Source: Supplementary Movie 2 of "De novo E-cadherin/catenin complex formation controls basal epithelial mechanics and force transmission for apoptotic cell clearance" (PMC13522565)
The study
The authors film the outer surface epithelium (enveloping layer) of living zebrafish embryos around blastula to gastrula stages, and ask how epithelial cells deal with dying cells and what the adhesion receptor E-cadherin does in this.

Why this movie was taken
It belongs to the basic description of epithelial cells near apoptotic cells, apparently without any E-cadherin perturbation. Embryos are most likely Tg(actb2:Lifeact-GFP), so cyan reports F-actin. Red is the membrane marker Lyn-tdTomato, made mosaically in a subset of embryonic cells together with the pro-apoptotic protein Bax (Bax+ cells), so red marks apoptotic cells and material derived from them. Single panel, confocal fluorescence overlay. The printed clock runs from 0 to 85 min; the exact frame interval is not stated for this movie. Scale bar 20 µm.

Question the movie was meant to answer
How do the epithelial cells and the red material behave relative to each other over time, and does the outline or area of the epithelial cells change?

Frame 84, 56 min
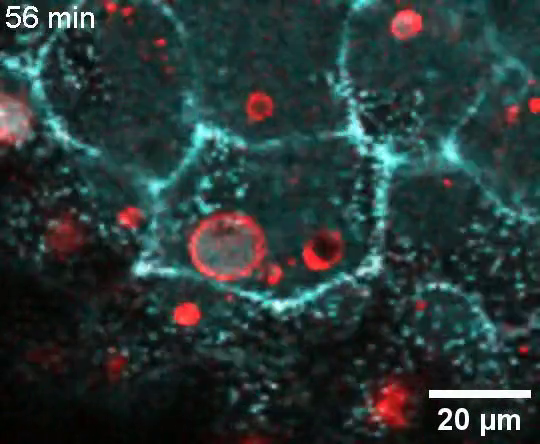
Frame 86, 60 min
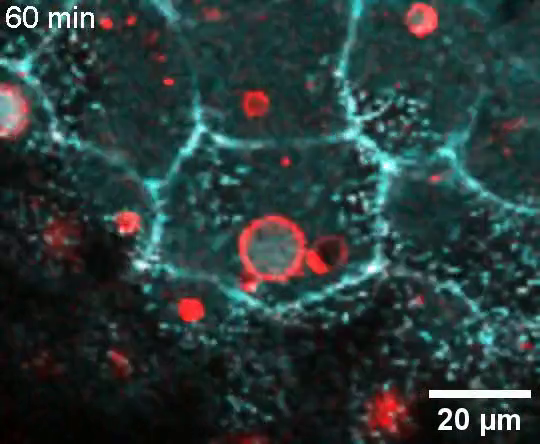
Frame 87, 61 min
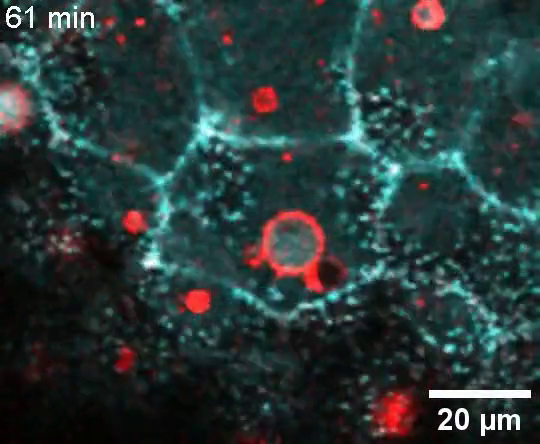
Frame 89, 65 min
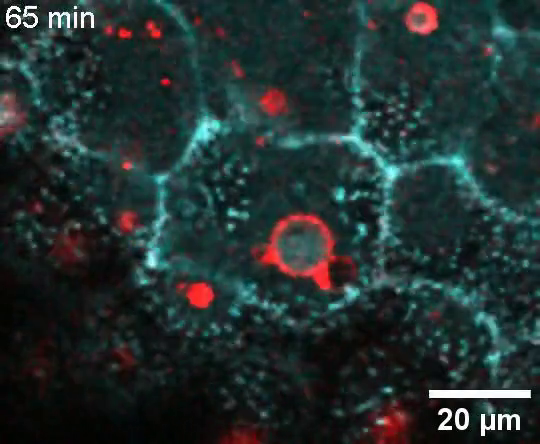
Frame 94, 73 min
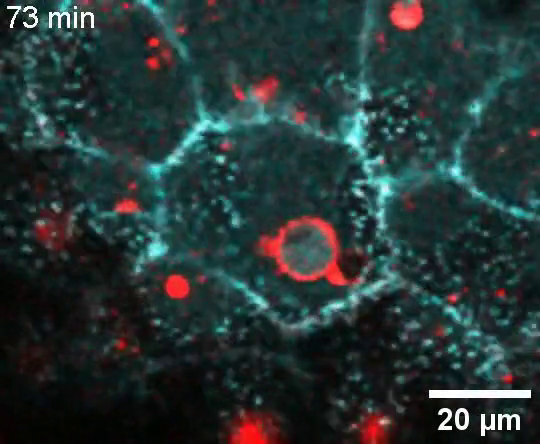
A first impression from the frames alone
The largest body contracts from a wide oval to a smaller round body in about 5 min, then keeps a constant size. The notes follow this body's movement but not its shrinkage. Seen: at 55-56 min the Lyn-tdTomato ring is about 15 by 13 µm. At 60 min it is near 13 µm, and from 61 to 85 min it is a round ring about 12 µm wide that hardly changes. These are rough readings from the contact sheet, and they imply a loss of about a quarter of the sectional area. The loss coincides with the fast run and docking, and with dense Lyn-tdTomato material collecting at the rim. The even Lifeact-containing fill stays. Inference: a phagosome may be shrinking by water and solute loss, with surplus membrane gathering into the dense pieces. A remnant squashed in the plane could instead be rounding up, or the section may have moved off the equator. The sharp stop at a stable size looks more like a discrete step than slow degradation. A lasting focal shift at 56-61 min is the main alternative.

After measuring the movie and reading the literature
Freshly swallowed dead cell becomes a smaller circle
In one fish-embryo skin cell, a just-swallowed dying cell looks like a wide oval and within about six minutes becomes a smaller circle of steady size, more likely because it rounds up than because it loses volume, although its height was never imaged.

When a surface epithelial cell of the zebrafish embryo swallows a dying cell, the target is taken in at the basal, actin-rich surface and then carried as a phagosome. In this movie the largest body seems to contract at 56-61 min. The first reader suggested fluid loss.

What is untested comes first: the height of this body was never shown, so its volume is unknown. What is seen, in one body of one cell, is a change of its optical section. Ring fits give 14.2x11.9 µm at 55 min and 11.3x11.0 µm at 61 min; area falls from 132 to 98 µm², then stays at 98-104 to 85 min. The body was still enlarging in the section between 50 and 55 min, so the large size is a peak shortly after the uptake marked by the authors. The loss is directional: the long axis drops 20%, the short axis 7%.

Focus evidence is mixed. Two other bodies and overall sharpness hold steady over frames 83-87, and the rim does not widen. But a third body shrinks, and the dark ring in the same cell dims to a crescent in the same minutes. A local shift in z therefore remains a serious rival, at about 25%.

Fluid loss has little support. Raw Lifeact signal in the lumen is flat; relative to cytoplasm it rises about 13%, far below the roughly 1.6-fold expected for isotropic loss, and this is a weak test. The dense red pieces were separate bodies before contact, not shed membrane.

One body in the paper's MOESM18 has a side view. It is wide and flat before uptake and round after it; height rises about 35% and the product of the axes is nearly unchanged. The displayed plane switches, the top-view area dips and recovers, and the flat stage is earlier than here, so this is support rather than proof. In MOESM9 one new phagosome is elongated for a single frame, returns to aspect 1.10 later, and loses no area. The 26% loss is thus not reproduced.

I favour rounding of a flattened body, at about 60%. The cause of any flattening is untested. The authors do not describe the event, though their Methods treat irregular bodies as targets and circular ones as phagosomes. The main Fig. 1C image was not available. Macrophage targets regaining roundness after internalisation are already reported (PMC8585483), as is osmotic shrinkage of macropinosomes (PMC9203271). What remains new is one trace in an embryonic epithelium. Side views from the original z-stack would settle it.

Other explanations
(1) Movement of this body, or of this cell region, through the section, as main cause: about 25%. For: the section was growing until 55 min as the body came into plane; it runs sideways at the same time; the neighbouring dark ring in the same cell dims in the same minutes and the lower-right body is smaller; a 13 µm sphere cut 3.3 µm off centre gives 11.2 µm. Against: two other bodies stable over f83-87, rim not broader, aspect change, steady diameter for 24 min. (2) True volume loss by water or ion efflux: about 10%. For: brighter ring; excess red in disc 8200 to 10700 (but attached red pieces enter the disc and display is scaled); lumen-to-cytoplasm green ratio 1.76, 1.58, 1.70, 1.91, 1.98 over f83-87, a rise of about 13% because the cytoplasm reading falls. Against: raw lumen green flat (104, 90, 97, 105, 99), where an isotropic loss of this section would need about 1.6-fold concentration; this is a weak test since puncta lie over the body at f83 and Lifeact binds actin. The short axis barely changes. The dense red pieces were separate bodies before contact, so are not shed surplus membrane. (3) Pinching off of part of the body: about 3%, no fragment seen. (4) Segmentation, display or duplicate-frame artefact: about 2%.

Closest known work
PMC8585483 (opened), nearest: in macrophages, sphericity of deformable particles dips during uptake and returns after internalisation (23 live events); it also reports compression rising after completion and raises osmotic shrinkage as a possible cause. Same: target deformed in uptake, round after. Different: FcR macrophages and hydrogel beads in vitro. PMC9203271 (opened): osmotic shrinkage of macropinosomes through ASOR; fluid vacuoles, not corpses. PMC11581207 (opened): corpse membrane breakdown, no such size step in the passages found. PMC9485704 (abstract only): actomyosin cup closure in retinal epithelium. Left as new: only a single in vivo trace in an embryonic epithelium.

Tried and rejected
Field-wide focal shift: unlikely (two of three other bodies stable over f83-87, sharpness steady) but a local shift is NOT excluded, because the dark ring in the same cell and the lower-right body changed. Rim broadening as a sign of oblique sectioning: none, though modest offsets could escape it. Lumen green as a concentration test: inconclusive (raw flat, ratio to cytoplasm up about 13%). Total disc red: confounded by attached pieces. Threshold areas of the body stay 154-172 over f83-92 because docked pieces merge with it; this contradicts the loss on its face, so ring fits were used. MOESM9 body A: fits 40-54 µm², drifting up, too noisy to use. First script failed on an import.

